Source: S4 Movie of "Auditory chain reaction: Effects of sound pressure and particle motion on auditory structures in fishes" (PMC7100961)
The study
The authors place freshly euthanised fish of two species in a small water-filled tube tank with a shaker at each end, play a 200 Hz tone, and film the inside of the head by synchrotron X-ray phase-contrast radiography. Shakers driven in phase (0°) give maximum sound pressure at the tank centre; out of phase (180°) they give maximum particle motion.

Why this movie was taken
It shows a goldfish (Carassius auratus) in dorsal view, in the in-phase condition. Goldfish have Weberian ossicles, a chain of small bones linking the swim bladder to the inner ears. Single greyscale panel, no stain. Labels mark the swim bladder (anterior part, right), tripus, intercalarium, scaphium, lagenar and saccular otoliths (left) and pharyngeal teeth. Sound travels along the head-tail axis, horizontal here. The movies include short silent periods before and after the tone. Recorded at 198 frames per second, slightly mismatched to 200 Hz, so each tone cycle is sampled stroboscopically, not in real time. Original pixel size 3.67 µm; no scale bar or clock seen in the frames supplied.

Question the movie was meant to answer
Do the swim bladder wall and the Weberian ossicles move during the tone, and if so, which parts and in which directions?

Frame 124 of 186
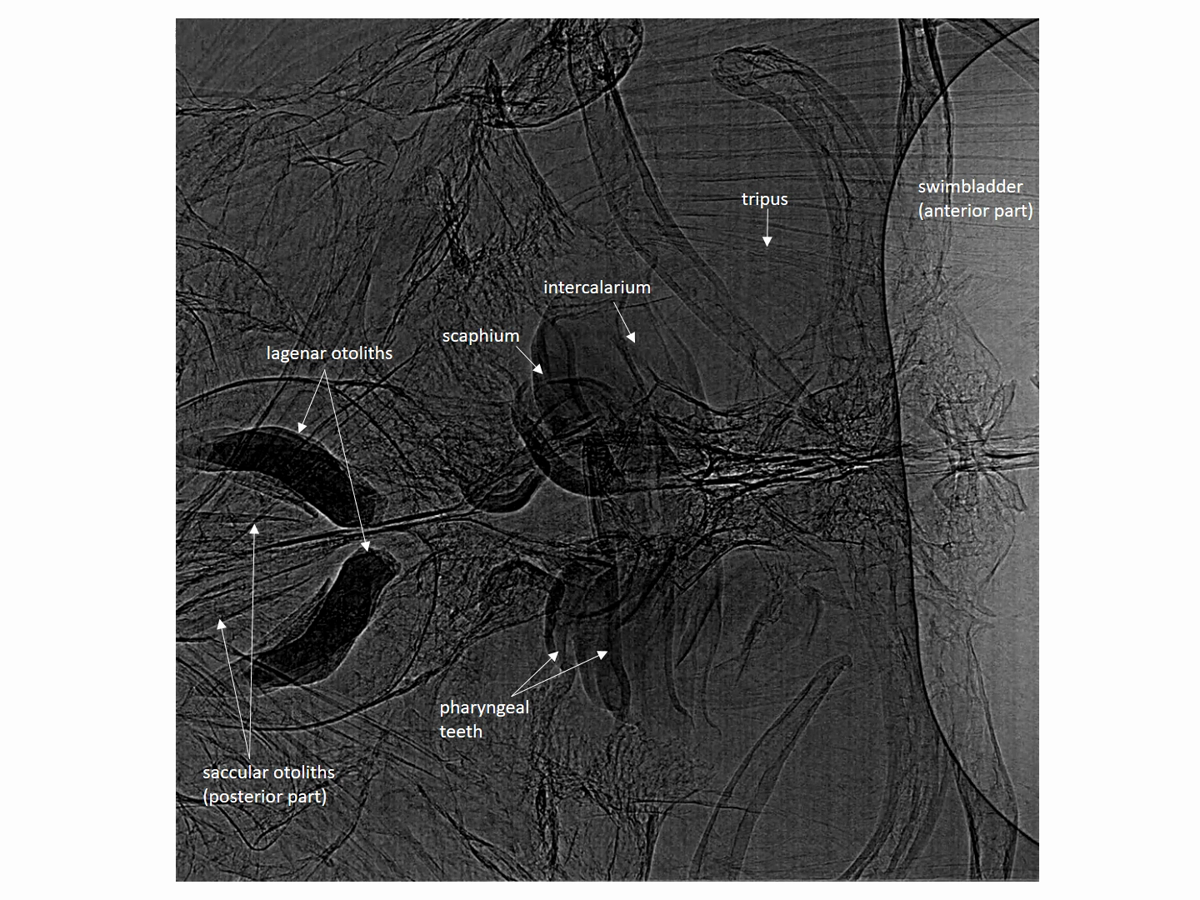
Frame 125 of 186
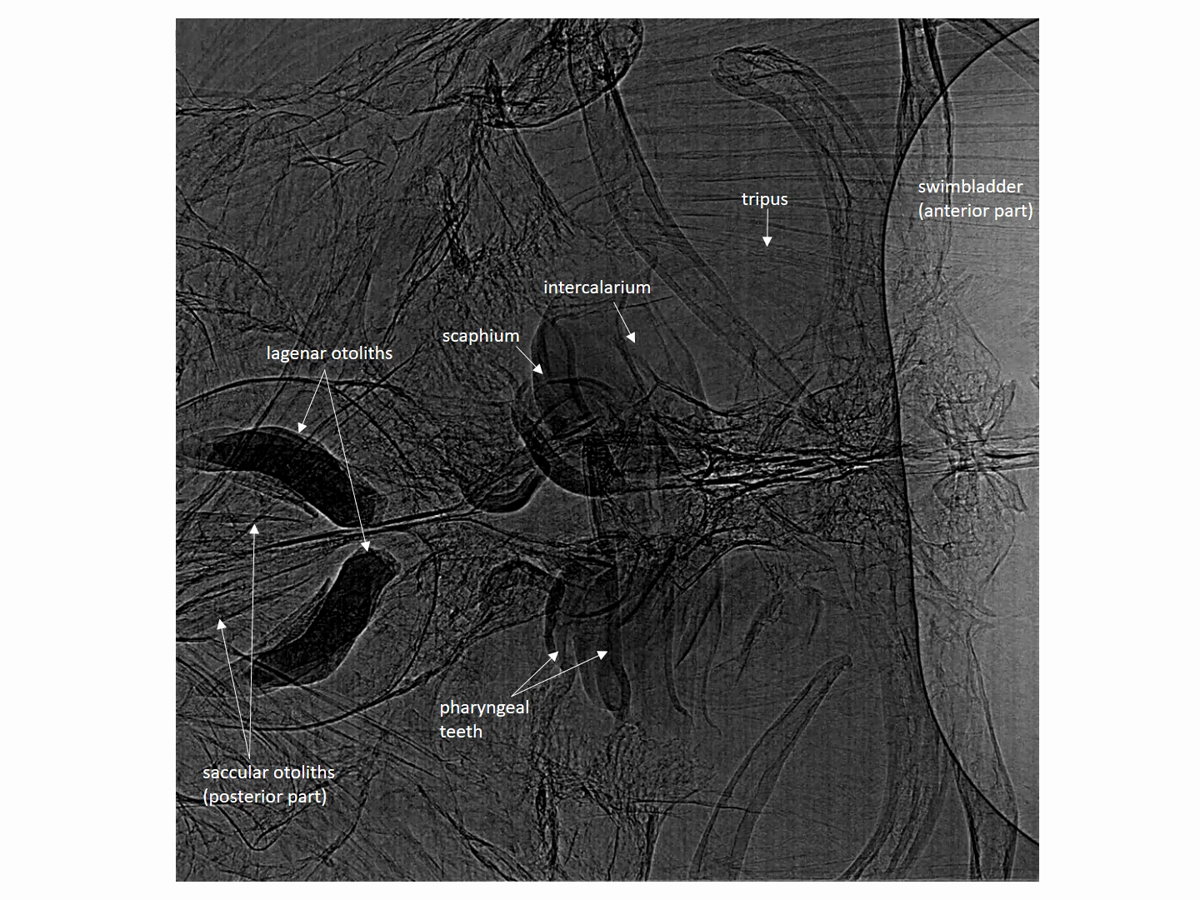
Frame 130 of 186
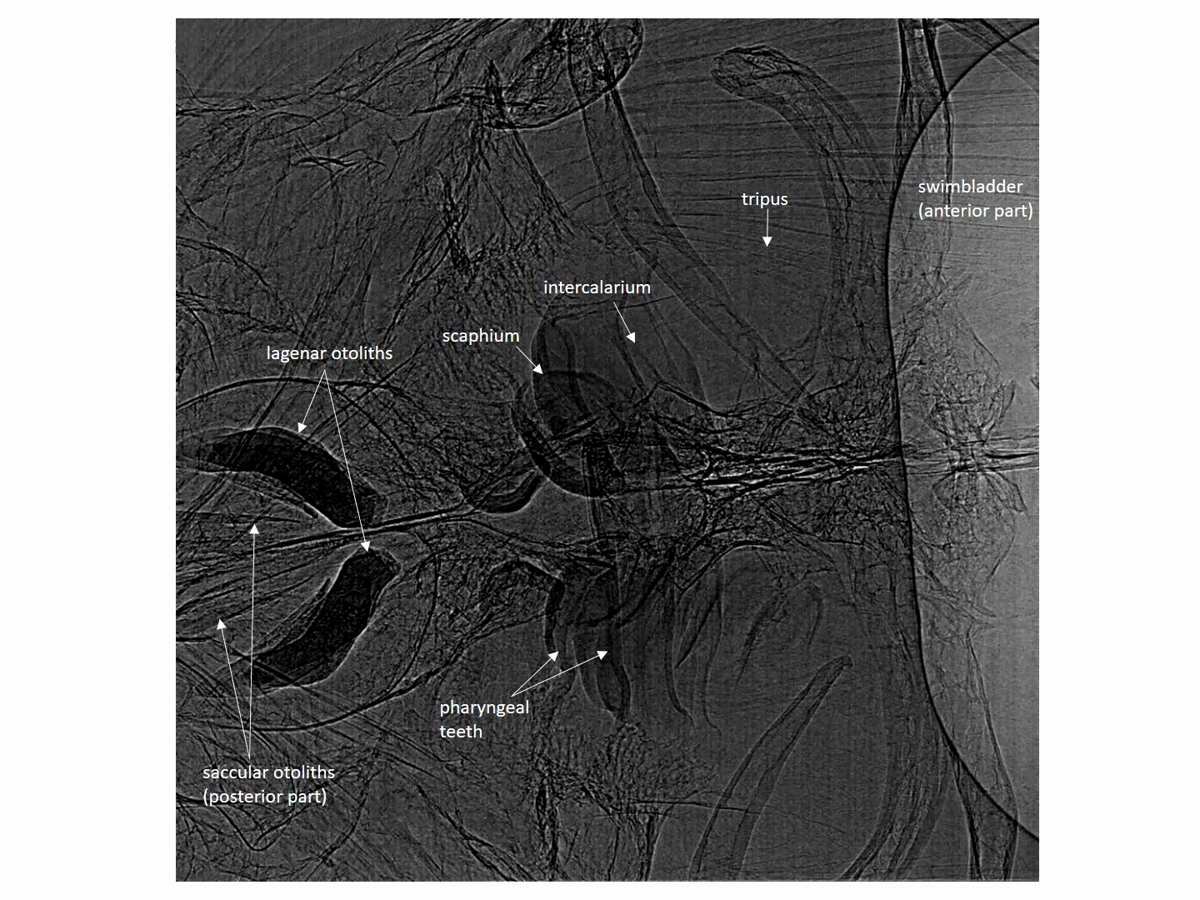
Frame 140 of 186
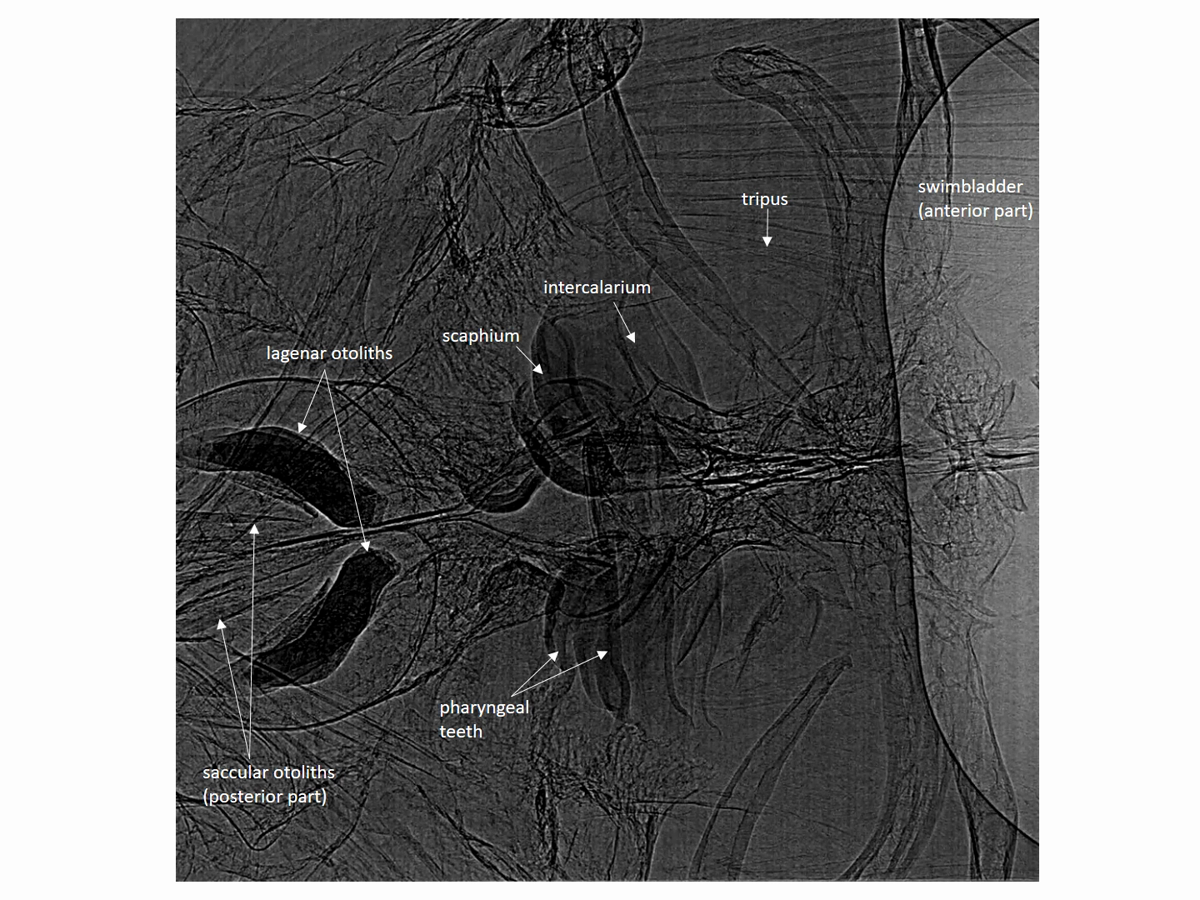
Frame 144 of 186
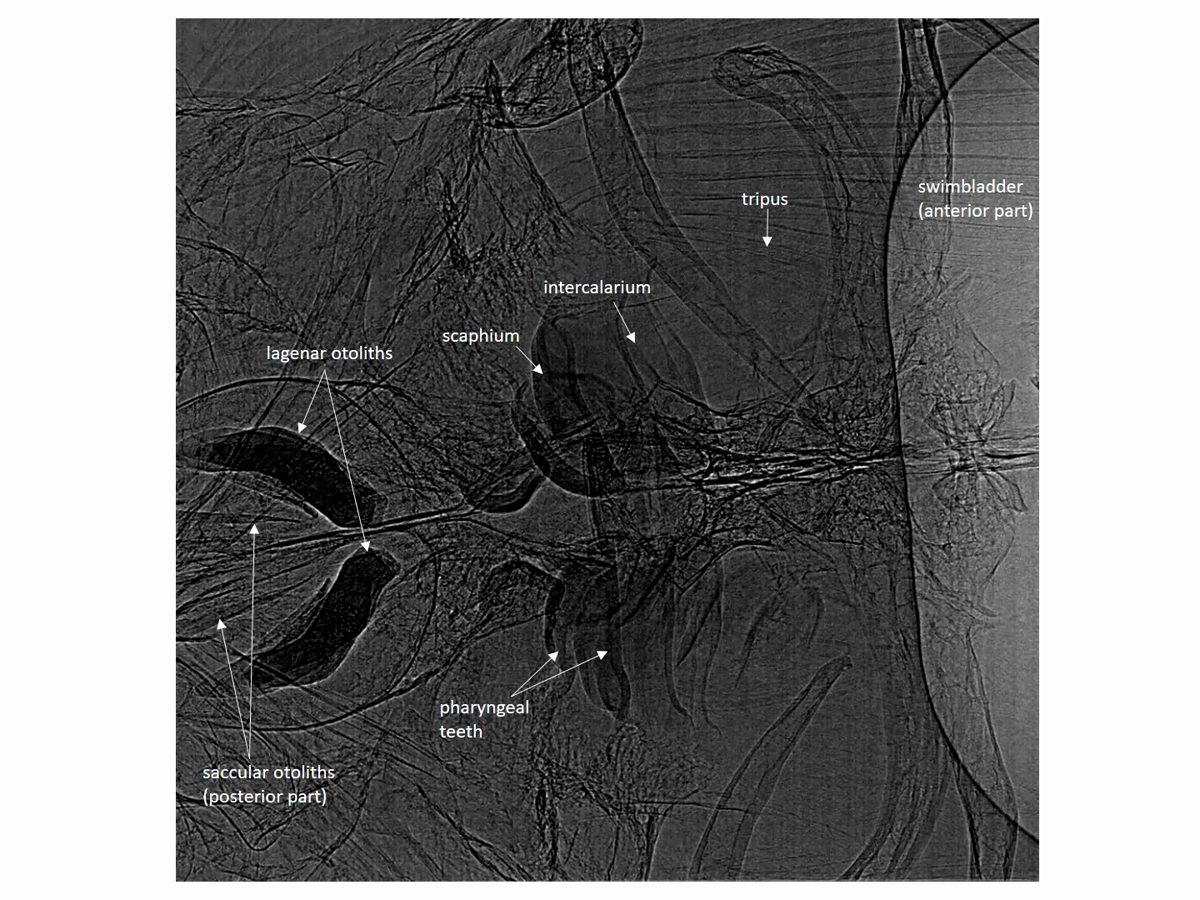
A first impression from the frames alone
The scaphia swing farther than the bladder wall that drives them. Seen: in this projection the scaphia travel roughly two to three times as far as the flank wall, and the hind part of the tripus also outdoes the wall. Known: a published finite-element model of the zebrafish chain predicts displacement falling from tripus to scaphium. Inference: in goldfish at 200 Hz the chain may conserve or increase displacement rather than trade it for force, which would change the expected fluid drive to the saccules. Out-of-plane wall motion could make the wall look too small in its swing.

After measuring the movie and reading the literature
Goldfish ear bones outswing visible bladder edge
In one goldfish filmed by X-ray from above, both of the small bones nearest the ears swing up to about twice as far as the most mobile visible edge of the swim bladder, but the patch of bladder that really drives them is hidden in this view, so true amplification is not shown.

What cannot be done comes first. To say that the ear-bone chain amplifies bladder motion one must track, in three dimensions and in one fish, the wall under the tripus and the scaphium. The files hold no such data, and two of the three published plots that pair wall and scaphium show the wall moving more along the main axis. Amplification is therefore not shown.

What is seen is narrower. In this dorsal movie of one goldfish the tone appears as a clean cycle of 12.2 unique frames between still periods. A dense scan of the visible bladder edge (117 of 125 sites usable) gives a median swing of 3.4 px and a maximum of 6.4 px; the flank level with the hind tripus swings 0.9-3.9 px. Both scaphia swing about 8-10 px at their free rim by edge tracking, with a lower layer fit of 6.6 px at one edge. Template boxes give medians of 6.6 and 7.2 px and upper tenths of 10.4 and 12.4 px, but most boxes fail the quality gate. The rim thus outdoes the largest wall swing by about 1.3-1.6 fold and the flank level with the tripus by two fold or more; the median scaphial box barely exceeds the largest wall swing. The hind tripus (at most 5.3-5.7 px) beats only the nearby flank. Static bone moves about 0.5 px. Both scaphia move to the midline as the wall moves forward, within about 15 degrees, as the paper says.

The likeliest reading is geometric, and inferred. The scaphium is a hinged cup whose rim sweeps an arc in this plane. The visible wall is only an outline; the authors' model places the hind tripus over the bladder's upper surface, which faces the beam. In lateral view of another fish the wall moves most.

One comparison within the chain is firmer but still limited. The scaphium exceeds every tracked part of the tripus on 2 of 2 sides. The authors' plots agree on the mediolateral and dorsoventral axes but reverse rostrocaudally on the left. A zebrafish model gives the tripus about 25 times the scaphial motion at its peak, and its authors cite ultrasonic measurements that favour a fall along the chain. Species, frequency, loudness, dead tissue or unseen depth motion could explain the gap; none was tested.

The source paper plots these motions without a ratio in the passages read. Its goldfish dorsal figures S6 and S7 concern otoliths only. What remains new is the in-plane amounts in one movie.

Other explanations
1) Real 3D gain from driving wall to scaphium: for, 2 of 2 scaphia in plane and right-side dorsal plot (mediolateral +/-0.6 against wall +/-0.25). Against, 2 of 3 published plots that pair them: left dorsal (wall +/-1.1, scaphium +/-0.55, mediolateral) and lateral. Likelihood 0.2. 
2) Very loud tone or dead tissue altering the chain: for, fish are dead and levels far above natural; against, authors report regular patterns across levels. Untested here. Likelihood 0.1 as main cause. 
3) Tracking error: for, overlapped windows fail (0.95 and 14.7 px), most scaphial boxes fail the gate, and some passing ones may be inflated by sliding along the edge; against, kymographs show the swing and three methods agree that the rim exceeds the wall. Likelihood 0.05. 
4) Whole-body shaking: bone moves about 0.5 px and the two scaphia move mirror-wise. Rejected.

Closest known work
Nearest: PMC7100961 (source, opened): plots wall and ossicle displacement for the same kind of fish and tone; it already shows scaphium above tripus laterally and scaphium above wall on one side, with the reverse in two plots; no ratio found. 
PMC10777150 (opened): zebrafish finite-element model, tripus to scaphium about 25:1 at peak, falling along the chain; it says an earlier goldfish mathematical model (Finneran and Hastings 2000, not read) did not predict that fall, while ultrasonic measurements there did. Those measurements speak against a gain. 
PMC8778803 (passages) and PMC12439379 (passages): tomography and radiography of ossicle motion; no ratio found there. 
PMC7000179: not open. 
Left as new: only the in-plane amounts in this one movie.

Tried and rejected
PCA modes mix tone and drift, so fits carry a linear drift term. Dark-line tracking alone overstates double edges (upper scaphium 10.1 against 6.6 by layer fit). Upper tripus neck and vertebra line tracks failed (residuals 5.3 and 3.0 px). Template matching slides along slanted walls (7.3 and 9.9 px where the normal swing is about 5), so the wall was measured across its edge; scaphial boxes can slide too, so edge tracks are preferred for the ratio. The first wall maximum of 5.3 px was too low; the dense scan gives 6.36. S5 has no bladder, S6 is cropped. A 3D sum of dorsal and lateral plots was rejected: different fish and landmarks.

